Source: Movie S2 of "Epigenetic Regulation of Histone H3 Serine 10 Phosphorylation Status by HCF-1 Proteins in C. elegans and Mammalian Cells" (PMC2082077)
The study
The authors use hcf-1 deletion mutants of the worm C. elegans to ask what the HCF-1 protein does in animal development, and compare this with mammalian cells.

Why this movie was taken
It is one of a set of time-lapse recordings of very early wild-type and mutant embryos. This embryo is from the pk924 strain, a homozygous hcf-1 deletion predicted to leave only a short peptide. The mother was grown at 12°C and cut open; the embryo was mounted on an agarose pad under a sealed coverslip, with the stage kept at 12°C. Single-panel transmitted-light DIC view of one embryo; no fluorescent marker. Images were taken every 7 s and played at 8 images per second; the file appears to show each image about twice. About 270 distinct images would be roughly 31 min, if none were dropped. The end frames show no clock, labels or scale bar. Which end is anterior is unsure.

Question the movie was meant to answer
How do the first cell divisions proceed in a pk924 embryo at 12°C, and do they differ from wild type?

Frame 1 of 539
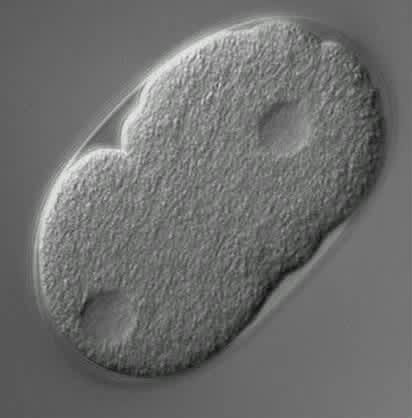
This is a one-cell C. elegans embryo, fertilised but not yet divided, preparing its first asymmetric mitosis inside the eggshell. Nuclei show in DIC as smooth discs because they exclude the yolk granules and organelles that roughen the cytoplasm. In wild type, sperm-derived centrosomes polarise the cortex, and actomyosin contracts toward the anterior, ruffling it and drawing in a transient pseudocleavage furrow. The maternal pronucleus then travels on microtubules to the paternal one; the pair centres and rotates, and an off-centre spindle makes a larger AB and a smaller P1 cell. Early embryos run largely on maternal supplies, so a homozygous mutant mother should leave this one without full-length HCF-1. The test is whether the first divisions proceed normally in the cold, which itself slows the cycle.

The embryo now appears to be at pseudocleavage. Two separate pronuclei are present, and the cortex is deeply indented on one side and shallowly on the other, with no membrane crossing between. Large, round nuclei beside so incomplete a furrow argue against late cytokinesis. The pronucleus against the cortex is probably paternal, marking the posterior; the other, already well inside near a notched cortex, is probably maternal and migrating. Nothing yet looks clearly abnormal.

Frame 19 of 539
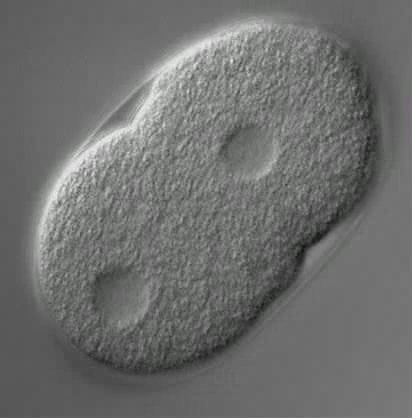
The two pronuclei are drawing together, closing about a quarter of the gap between them in roughly two minutes. The inner one has moved about twice as far as the one that began at the cortex, which has now pulled clear of it. This unequal approach supports the earlier guess that the faster one is maternal and the slower one paternal, so the paternal end is probably posterior. In wild type, dynein walks the maternal pronucleus along microtubules growing from the sperm-derived centrosomes, and the same machinery is probably working here, though DIC cannot show it.

The cortex is also remodelling. The deep notch becomes shallower and opens out, while the opposite side sharpens into a cleft and the notch near the presumed anterior end smooths away. The actomyosin is therefore redistributing its contraction, and pseudocleavage is not yet over. Both pronuclei remain round and intact, so nuclear envelope breakdown has not begun. Nothing here points to a defect from losing HCF-1.

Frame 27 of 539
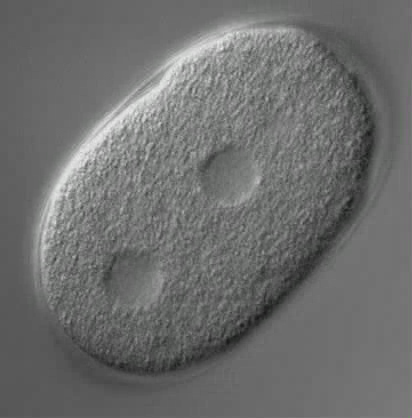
Pseudocleavage is ending as the pronuclei speed up toward each other. In a little under a minute the cortex relaxes and cytoplasm refills the space beneath the eggshell: the sharper cleft flattens completely, while the opposite notch shrinks to a shallow dent that also shifts toward the presumed anterior. Regression without a membrane partition confirms that this was a pseudocleavage furrow. In wild type it also regresses around the time the pronuclei meet, as cortical actomyosin contractility falls and the contractile network remains concentrated anteriorly; the drifting dent fits that but does not show it.

The pronuclei close more than a quarter of the remaining gap, nearly twice the earlier rate. The presumed maternal one still travels farther, while the paternal one moves inward. Acceleration probably means that dynein on the maternal envelope is now engaged with more of the microtubules from the sperm asters. Both envelopes remain intact, and the sequence still looks like wild type.

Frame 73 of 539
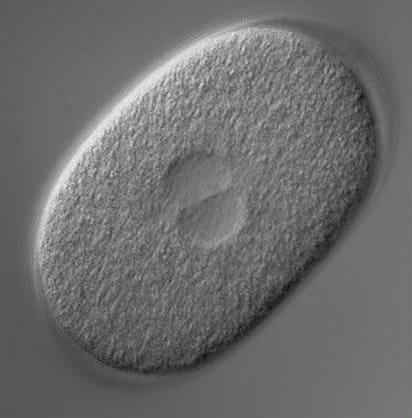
The pronuclei meet, and the joined pair centres and rotates to set up the axis of the first division. The maternal pronucleus covers most of the remaining gap within about half a minute and touches the paternal one by about 50 s, nearer the paternal end of the embryo. In wild type they meet in the posterior half, so this strengthens the orientation guess. After a pause of a minute or so, the pair moves steadily to about mid-embryo over some three minutes. It rotates by roughly 60°, mostly during this movement, and the flattened interface now lies closer to the long axis.

In wild type, the two centrosomes sit at opposite ends of that interface, so rotation carries them onto the long axis. Dynein pulling on astral microtubules from the cytoplasm and cortex probably drives both movements here. Pseudocleavage has fully regressed. Both envelopes still have sharp borders, so breakdown has not begun, and alignment is incomplete. No step so far looks abnormal without HCF-1.

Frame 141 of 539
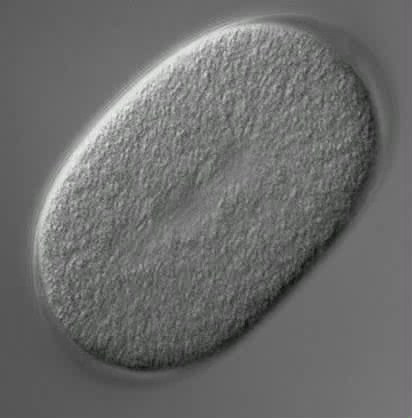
The embryo enters mitosis and builds its first spindle. The joined pronuclei finish most of their rotation within about a minute and a half, bringing their interface close to the long axis. Over roughly the next two and a half minutes, both envelopes lose their sharp borders and the two discs merge into one diffuse clear area, so the nuclear envelopes are breaking down. Mitotic kinases, chiefly CDK-1 and PLK-1, probably dismantle the pores and lamina.

Over the last four minutes, that area narrows and lengthens into a granule-poor band, slightly oblique to the long axis. Microtubules and centrosomes exclude yolk granules in DIC, so this is probably the spindle, with the smoother regions toward its ends marking its poles. It still lies near mid-embryo; in wild type it shifts posteriorly during metaphase and anaphase. In the last half minute its posterior end starts to swing sideways. In wild type such rocking begins at anaphase onset (PMC5071606), so anaphase may be starting, though no furrow has formed. Spindle assembly looks normal without HCF-1, though unlabelled chromosomes leave their alignment untested.

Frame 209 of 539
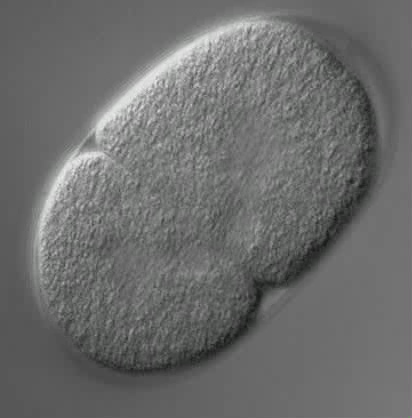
The embryo passes through anaphase, with its spindle rocking, and is now in its first cytokinesis, dividing unequally. During the first two minutes or so the granule-poor spindle lengthens along the long axis while its two ends swing sideways in opposite directions, for two to three cycles of about a minute each. In wild type, cortical dynein pulling on astral microtubules drives this rocking, at about 25 s per cycle under warmer conditions (PMC5071606); a slower swing fits 12°C. The poles settle as the cortex puckers on both sides, where midzone and aster signals probably activate RHO-1 to assemble an actomyosin ring.

The furrow closes unevenly. One side folds in over the next minute and a half; by about three and a half minutes after the first puckers, a thin line of probably apposed membrane runs from its cleft past the long axis. The other side deepens mainly later, and the clear midzone bends toward it, probably pushed by the advancing ring. One-sided closure is normal in wild-type zygotes (PMC12013513).

The furrow lies off-centre, leaving a smaller prospective P1, whose end is posterior, and a larger AB. No complete partition is visible. Polarity and furrowing appear to work without full-length HCF-1.

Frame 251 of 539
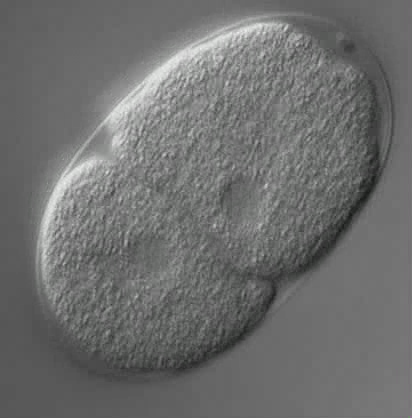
The embryo is leaving mitosis and reassembling its nuclei on either side of the division plane. For most of these five minutes, the clear regions left by the spindle persist in AB and P1. Smooth, rounder areas then appear, one in each cell, still near the boundary. They are probably daughter nuclei, where falling CDK-1 activity lets envelopes re-form and nuclear import swell them. They stand out within about half a minute, but the focal plane shifts in just that interval, so the true time of envelope assembly is earlier or more gradual than it looks.

Cytokinesis is probably finishing. A thin line of apposed membrane reaches inward from the first cleft and traces of a boundary run in from the opposite furrow toward it, which narrows as P1's edge bulges beside AB; single images do not resolve one continuous partition. A small body under the eggshell at AB's end, probably a polar body, supports that end being anterior. With one nucleus per cell and unequal daughters, the first division shows no obvious defect without full-length HCF-1, though subtle chromosome errors remain untested.

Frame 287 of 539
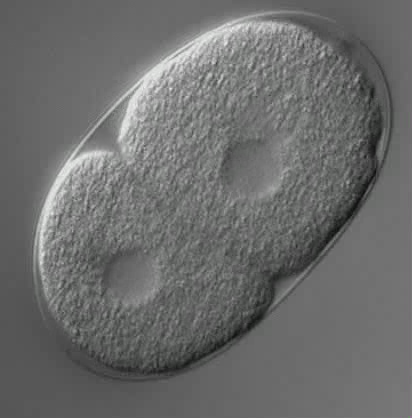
AB and P1 are in early interphase, swelling their new nuclei and moving them away from the division plane. Over about four minutes both nuclei become larger, rounder and sharper, which confirms that the smooth areas were daughter nuclei. Nuclear import and envelope growth probably drive this, alongside DNA replication, since early blastomeres go almost directly from mitosis into S phase. A focus change early on may exaggerate the first sharpening.

The nuclei end about half again as far apart, AB's moving anteriorly and P1's posteriorly. A smooth patch on the anterior side of AB's nucleus is probably its centrosome region, so dynein on the envelope may be drawing that nucleus toward the old spindle pole.

Both cells round up at the first cleft, leaving a wider gap beneath the eggshell, while P1's bulge at the opposite cleft relaxes. A faint boundary can be followed most of the way between the two clefts, one nucleus stays in each cell and neither furrow regresses, so cytokinesis appears to hold without full-length HCF-1.

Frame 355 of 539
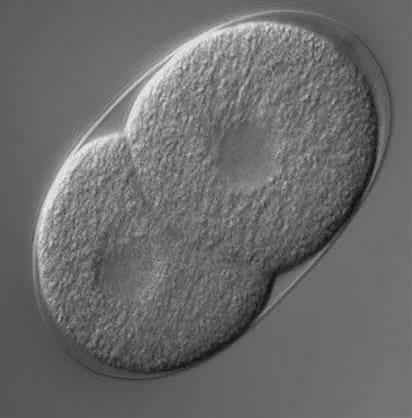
AB and P1 are separate cells settling into broad contact. Over about eight minutes the faint boundary between them sharpens into a continuous curved line reaching from one cleft to the other, clearest after five to six minutes. Cytokinesis therefore looks complete without full-length HCF-1; focus may affect when the line becomes distinct, so this does not time the closure.

AB rounds up and loses its surface puckers, and its face bulges into P1, which suggests higher cortical tension or internal pressure in AB. The first cleft becomes shallower, mainly late in the interval, as P1 spreads along AB; cadherin (HMR-1) adhesion and relaxing cortical actomyosin could both contribute.

Both nuclei remain in place but hardly separate further, so their main outward movement is over. Granules beside AB's nucleus become streaked, perhaps along growing astral microtubules. P1's nuclear edge looks softer, but focus could explain this. Neither cell shows a spindle, so AB's expected lead into mitosis remains untested.

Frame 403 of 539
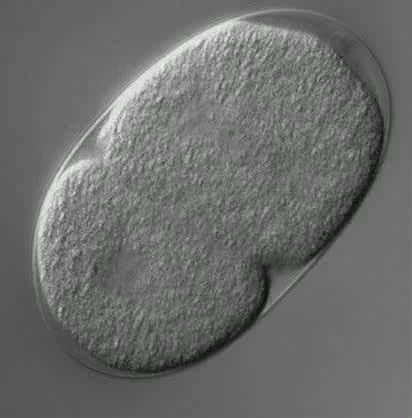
AB enters mitosis ahead of P1 and, within under six minutes, appears to reach anaphase. Its nucleus loses its sharp edge over the first two minutes or so, as the envelope breaks down, then narrows into a granule-poor streak, probably the spindle. By the end, faint clear areas lie farther apart across the embryo's width, suggesting separating poles on an axis transverse to that of the first division, as in wild-type AB.

AB changes shape mainly in the last minute: it widens against the eggshell, pushes past P1's shoulders and flattens anteriorly. Spindle elongation and a stiffening actomyosin cortex probably drive this; no AB furrow is clear yet.

P1's nucleus stays distinct until the last minute, then blurs, perhaps beginning breakdown. Its earlier softening was probably focus, since its edge sharpened again. In wild type, PAR-dependent PLK-1 and CDC-25 enrichment in AB, plus checkpoint delay in P1, sets this order (PMC7859328), so asynchrony appears preserved without full-length HCF-1.

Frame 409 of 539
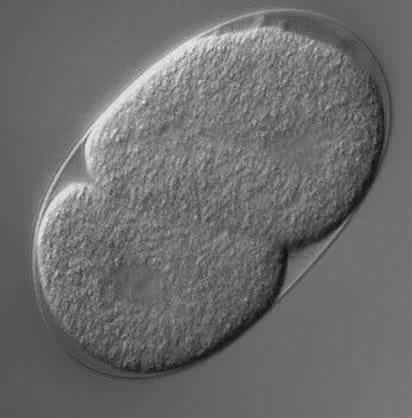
AB's anaphase spindle is now skewing away from its transverse axis, the move that in wild type places one daughter anterior (ABa) and the other posterior (ABp), fixing the dorsal side. In roughly 40 s, the side of AB at the first cleft slides posteriorly along the eggshell, while its opposite side shifts anteriorly. The two clefts are carried in opposite directions, and the faint clear areas that probably mark the spindle poles now lie on a line tilted toward the long axis. The anterior flank at the first-cleft side also withdraws from the shell. The slide at the first cleft is steady through the interval.

A lengthening spindle squeezed by the eggshell, together with chiral actomyosin flow, probably drives this. If the tilt holds, the first-cleft side should become ABp and dorsal. No AB furrow is clear yet.

P1's nucleus, displaced slightly as P1 gives way, again shows a rounded outline, so the earlier blur was probably focus, not breakdown.

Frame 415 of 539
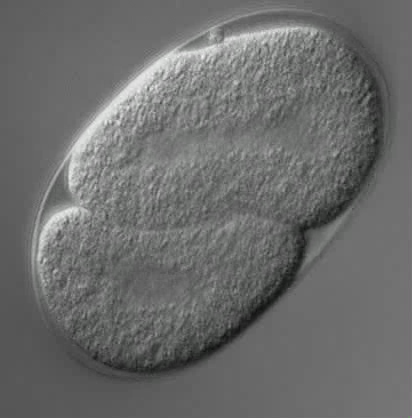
AB is in late anaphase, and its spindle continues to swing toward the long axis while probably starting to set its furrow. AB's granule-poor band now joins two broad clear pole regions, roughly halfway between transverse and long-axis alignment; a focus shift midway partly explains how suddenly it appears. Over about 40 s, AB's first-cleft side keeps sliding posteriorly and its opposite side anteriorly, so the tilt is holding and the first-cleft side should still become ABp.

A shallow dent forms beside the polar body late in the interval, roughly over the spindle's middle. There, midzone and aster signals would activate RHO-1, so it is probably AB's incipient furrow, though local withdrawal from the shell remains possible.

P1 yields to AB: their boundary becomes a sinuous line as P1 bulges into AB near the opposite cleft. P1's clear area broadens and blurs, perhaps approaching envelope breakdown, but focus is a confounder. The asynchrony and skew still resemble wild type.

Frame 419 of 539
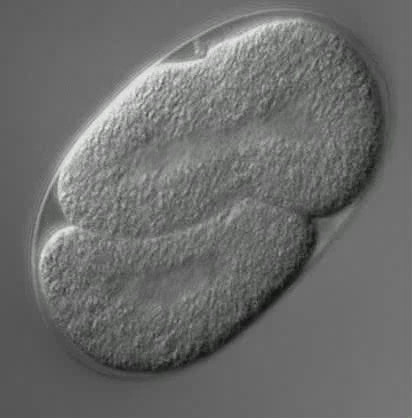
AB is starting cytokinesis while its late-anaphase spindle keeps turning. Over roughly half a minute the shallow dent beside the polar body sharpens into a stepped notch, mostly in the second half. The polar body is carried along with the cortex toward the first-cleft side. Such focused, progressive inward folding over mid-spindle supports a true furrow over local withdrawal from the shell, with an actomyosin ring probably starting to pull in from that side; no partition is visible yet.

The pole nearer the first cleft shifts posteriorly, tilting the spindle several degrees more toward the long axis. AB's first-cleft side again slides posteriorly and its opposite side anteriorly, so the ABp/ABa assignment still holds. P1 bulges further into AB almost opposite the notch, where AB's surface may be yielding as its furrow forms.

P1's clear area lengthens obliquely and its outline grows less distinct, which makes nuclear envelope breakdown more likely, but no spindle is resolved. AB's lead persists without full-length HCF-1.

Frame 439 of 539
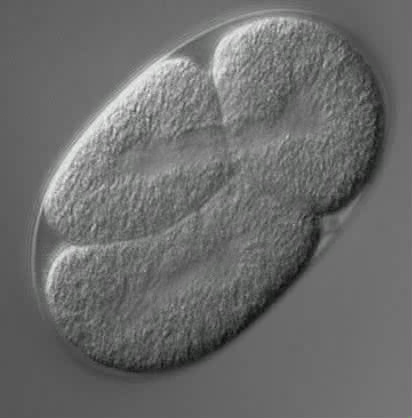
AB is completing cytokinesis, separating ABa from ABp. Over about two and a third minutes, the notch deepens into a cleft, fastest in the first 80 s, and then continues as a thin membrane line across the granule-poor midzone toward P1. A shorter fold on AB's opposite surface meets P1's advancing wedge, supporting the earlier idea that P1 fills the space where AB folds in. The actomyosin ring probably closes mainly from the free surface and compresses the midzone, but abscission cannot be judged in DIC.

The skew has held: ABa occupies the anterior, while ABp spreads posteriorly over P1 on the first-cleft side, probably dorsal. Their boundary with P1 straightens from its sinuous form as P1 gives way.

P1's rounded clear area becomes a narrow streak closer to the long axis than transverse. Envelope breakdown is now very likely, and this is probably its spindle, following AB by about five minutes. Long-axis alignment fits wild-type P1, where cortical dynein rotates the centrosomes. AB–P1 asynchrony and distinct division axes appear preserved without full-length HCF-1.

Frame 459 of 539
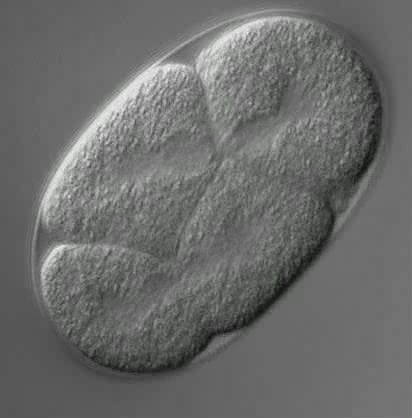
P1 passes through anaphase and begins cytokinesis, starting to separate prospective EMS from P2. For about the first 50 s its granule-poor streak lengthens along the long axis; it then resolves into two broad clear pole regions joined by a thinner band. This confirms the streak was P1's spindle. P1's cortex folds mostly in the last minute: its boundary with ABp sharpens into a corner filled by ABp's advancing wedge, and a notch appears opposite on the free surface. Both folds flank the spindle middle, so an actomyosin ring is probably closing, but no partition is visible.

P1's anterior end pushes forward against ABa, probably driven by spindle elongation. ABa and ABp press closer beneath the shell, while their midzone tapers to a narrow waist near P1, consistent with late ring closure.

P1 furrows nearly five minutes after AB, so asynchrony persists. The paper's wild-type embryo at 12°C shows about the same lag, and the usual two minutes in warmer embryos (PMC7859328) would stretch to a similar value in the cold.

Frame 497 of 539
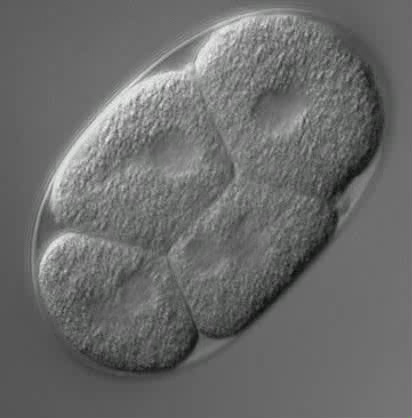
The embryo reaches the four-cell stage as P1 finishes furrowing into EMS and P2. Within about 40 s the free-surface notch becomes a sharp cleft; over the next two minutes a straight boundary replaces the granule-poor midzone, extending from that cleft to ABp's wedge. It stays in place, so the partition looks complete in this plane, with P2 posterior and slightly smaller.

ABa and ABp return to interphase first: their pole regions condense into smooth, rounded nuclei about midway through these four and a half minutes and then sharpen. Fainter clear areas, probably nuclei or old pole regions, form in EMS and P2 only near the end, so P1's daughters still lag.

ABp's corner pushes anteriorly between ABa and EMS, while EMS's front retreats, giving the diamond arrangement. ABp and EMS both touch P2; in wild type, these contacts carry P2's APX-1 signal to ABp and MOM-2 to EMS, which DIC cannot show. Cell arrangement still shows no obvious defect without full-length HCF-1.

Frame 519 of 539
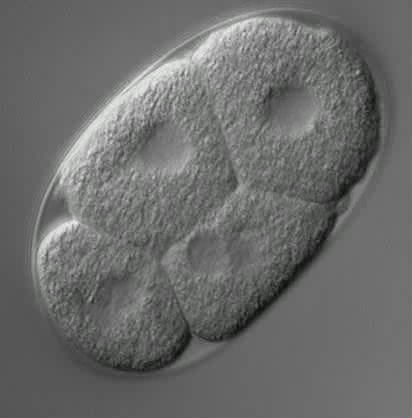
The four cells are back in interphase, rebuilding nuclei and settling against one another. Over about two and a half minutes, the ABa and ABp nuclei grow rounder and crisper as nuclear import probably swells them. EMS follows: about midway through, a small disc sharpens near its contacts with P2 and ABp, with a separate smooth region on its anterior side. The disc is probably the nucleus and the smooth region the old spindle-pole and centrosome area, so the earlier broad clearing in EMS was probably mostly pole rather than nucleus. P2's clear area shifts away from EMS but stays diffuse; late nuclear growth or focus could explain this.

The dorsal cleft between ABa and ABp becomes shallower, mainly in the second half, and the ABa–EMS boundary sharpens, consistent with HMR-1 adhesion and relaxing cortical actomyosin after cytokinesis. ABp's posterior edge instead withdraws from the shell, widening the space beside P2. One nucleus is visible in each of ABa, ABp and EMS, with no obvious defect without full-length HCF-1.

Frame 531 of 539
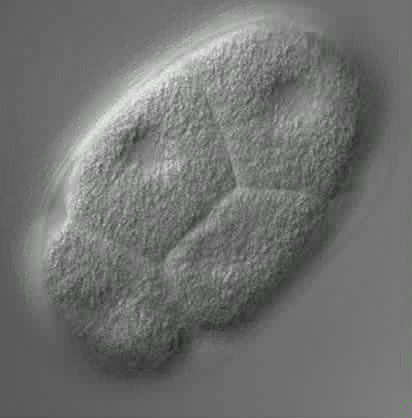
The four cells remain in interphase, with small adjustments in shape and nuclear growth rather than a new division. Over the first 75 s or so, the ABa and ABp nuclei keep sharp borders and change little in size, so their rapid swelling has probably slowed. EMS's nuclear disc stays beside its contacts with P2 and ABp, while the smooth region anterior to it becomes less distinct, fitting a spindle-pole remnant dispersing as the centrosome's microtubule array reorganises. P2's clear area looks somewhat rounder late on, probably its nucleus forming last, but no clean border is visible.

ABp's ruffled posterior edge smooths into an even face, probably as cortical actomyosin relaxes after cytokinesis.

At the end the focal plane moves, so the sudden blurring of all nuclei is not envelope breakdown. The ABp–EMS boundary now shows as a continuous line, confirming their separation in this plane. No defect without full-length HCF-1 is evident.

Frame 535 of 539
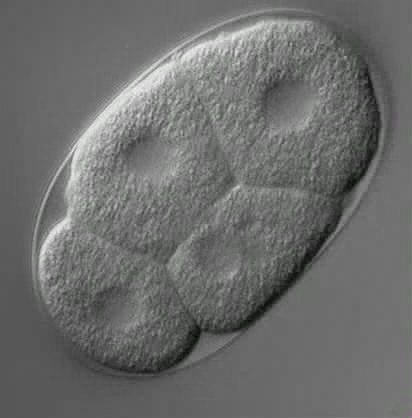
The embryo stays in four-cell interphase, and P2 now shows a recognisable nucleus. As focus sweeps through the embryo and returns, the ABa and ABp nuclei reappear round and sharp in the same places, confirming that their blurring was not envelope breakdown. EMS also has a clear disc. In two similarly focused views less than half a minute apart, P2's diffuse clearing becomes a rounder, granule-free disc with a partial border. Nuclear import is probably still swelling P2's nucleus, which fits its forming last, although a small difference in focal depth could contribute.

Each of the four cells now appears to hold one nucleus. Boundaries between all touching neighbours can be followed at one depth or another, and no furrow reopens, so both second-round cytokineses appear to have held. This embryo therefore shows no gross division defect without full-length HCF-1, but a single unlabelled recording cannot exclude chromosome errors, altered timing or defects in only some embryos.

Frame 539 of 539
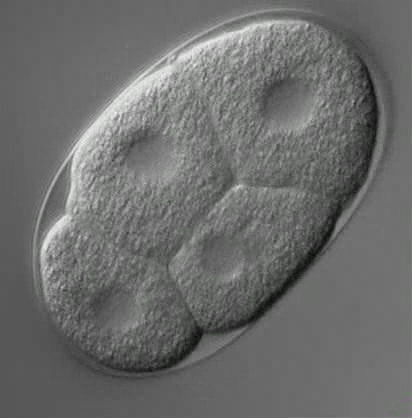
The embryo ends the recording in four-cell interphase, with all four nuclei formed and no cell yet preparing to divide again. Over roughly half a minute, the ABa and ABp nuclei keep their size, place and round borders, so they are neither swelling measurably nor breaking down. P2's nucleus becomes a clearer, rounder disc and EMS's a crisper one. This strengthens the case for one nucleus per cell, but the gain is abrupt and comes with a change of focal depth, so little of it can be credited to nuclear import.

The same focus change probably explains why the notch between ABa and EMS looks smoother and the ABp–P2 boundary fainter; neither is good evidence of cortical relaxation or lost separation.

From pronuclear meeting to four cells, this pk924 embryo shows unequal first division, AB before P1, and a diamond arrangement, as in wild type, and its furrows follow one another at nearly the intervals seen in the paper's wild-type embryo at 12°C. Full-length HCF-1 therefore seems dispensable for these gross steps here, while chromosome fidelity needs labelled chromatin and small timing differences need more embryos.

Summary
An early C. elegans embryo divides on maternal supplies: PAR polarity, dynein-pulled spindles and actomyosin rings produce unequal, asynchronous cells. Every image in the file is different, so at 7 s per image the recording lasts about 63 min. It opens in pseudocleavage, which regresses by about 3.5 min; the pronuclei meet in the presumed posterior half at about 4 min, then centre and rotate by about 9 min. Envelopes are gone by about 12 min and a spindle forms, which rocks from side to side as it elongates at about 16–18.5 min. The first furrow starts at about 18–19 min, off-centre, giving a larger AB and smaller P1. Nuclei stand out by about 29 min, and a sharp complete boundary by about 39 min, though part of that membrane is visible from about 22 min. AB loses its nuclear edge near 43 min; its transverse spindle skews toward the long axis and it furrows near 48.5 min. P1 furrows along the long axis at about 53 min. By about 57–58 min ABa, ABp, EMS and P2 form a diamond, and by the end each shows one interphase nucleus. Dynein, PAR and actomyosin roles come from other work; DIC shows only their outcomes.

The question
In this pk924 embryo the first divisions proceed in wild-type order: pronuclear meeting and rotation (frames 27–141), unequal first cleavage (209–251), AB before P1 with different axes (403–459), and four cells with one visible nucleus each (497–539). Timing is also close to the paper's wild-type embryo at 12°C, whose end title gives 5 s per image: first furrow to AB furrow takes about 30 min here and 31 min there, and P1 follows AB by about 4.7 min in both. So I see no gross defect without full-length HCF-1 in this embryo. The strain is not always so: in the paper's other pk924 movie the first furrow ingresses, regresses and leaves one cell with several nuclei before it divides again. The defect therefore does not appear in every embryo, but one embryo of each kind gives no frequency. DIC cannot reveal bridges, lagging chromosomes or chromatin state, and focus shifts blur some transitions.

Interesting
1. The mutant embryo's clock is slowed as cold alone would predict. The AB–P1 lag is about 2 min in other work (PMC7859328) and spindle rocking takes about 25 s per cycle (PMC5071606); a roughly 2.8-fold change per 10°C (PMC12394406) would bring them, from about 20°C, near the 4.7 min and 1 min seen here. Confidence is moderate: image intervals are nominal. Test: timestamped recordings of many wild-type and pk924 embryos at measured temperature.

2. The first furrow ingresses mostly from one side and the midzone bends strongly toward the other (frames 190–209). One-sided closure is normal (PMC12013513), and the wild-type embryo also starts on one side, but there the second side follows within about a minute, the midzone is not visibly pushed aside, and a straight partition shows some 3–4 min after furrowing begins. A tilt of the ring relative to the focal plane could explain the difference. Confidence is high for the asymmetry, low for HCF-1 involvement. Test: compare end-on NMY-2::GFP ring closure and histone-labelled chromosomes in both genotypes, including embryos whose furrow regresses.

3. P1 bulges into AB opposite AB's new furrow while AB's spindle skews (frames 415–439). P1 may fill space, or help turn AB. Confidence is moderate for the coupling, low for cause. Test: track skew in isolated AB cells and in embryos freed from the shell.

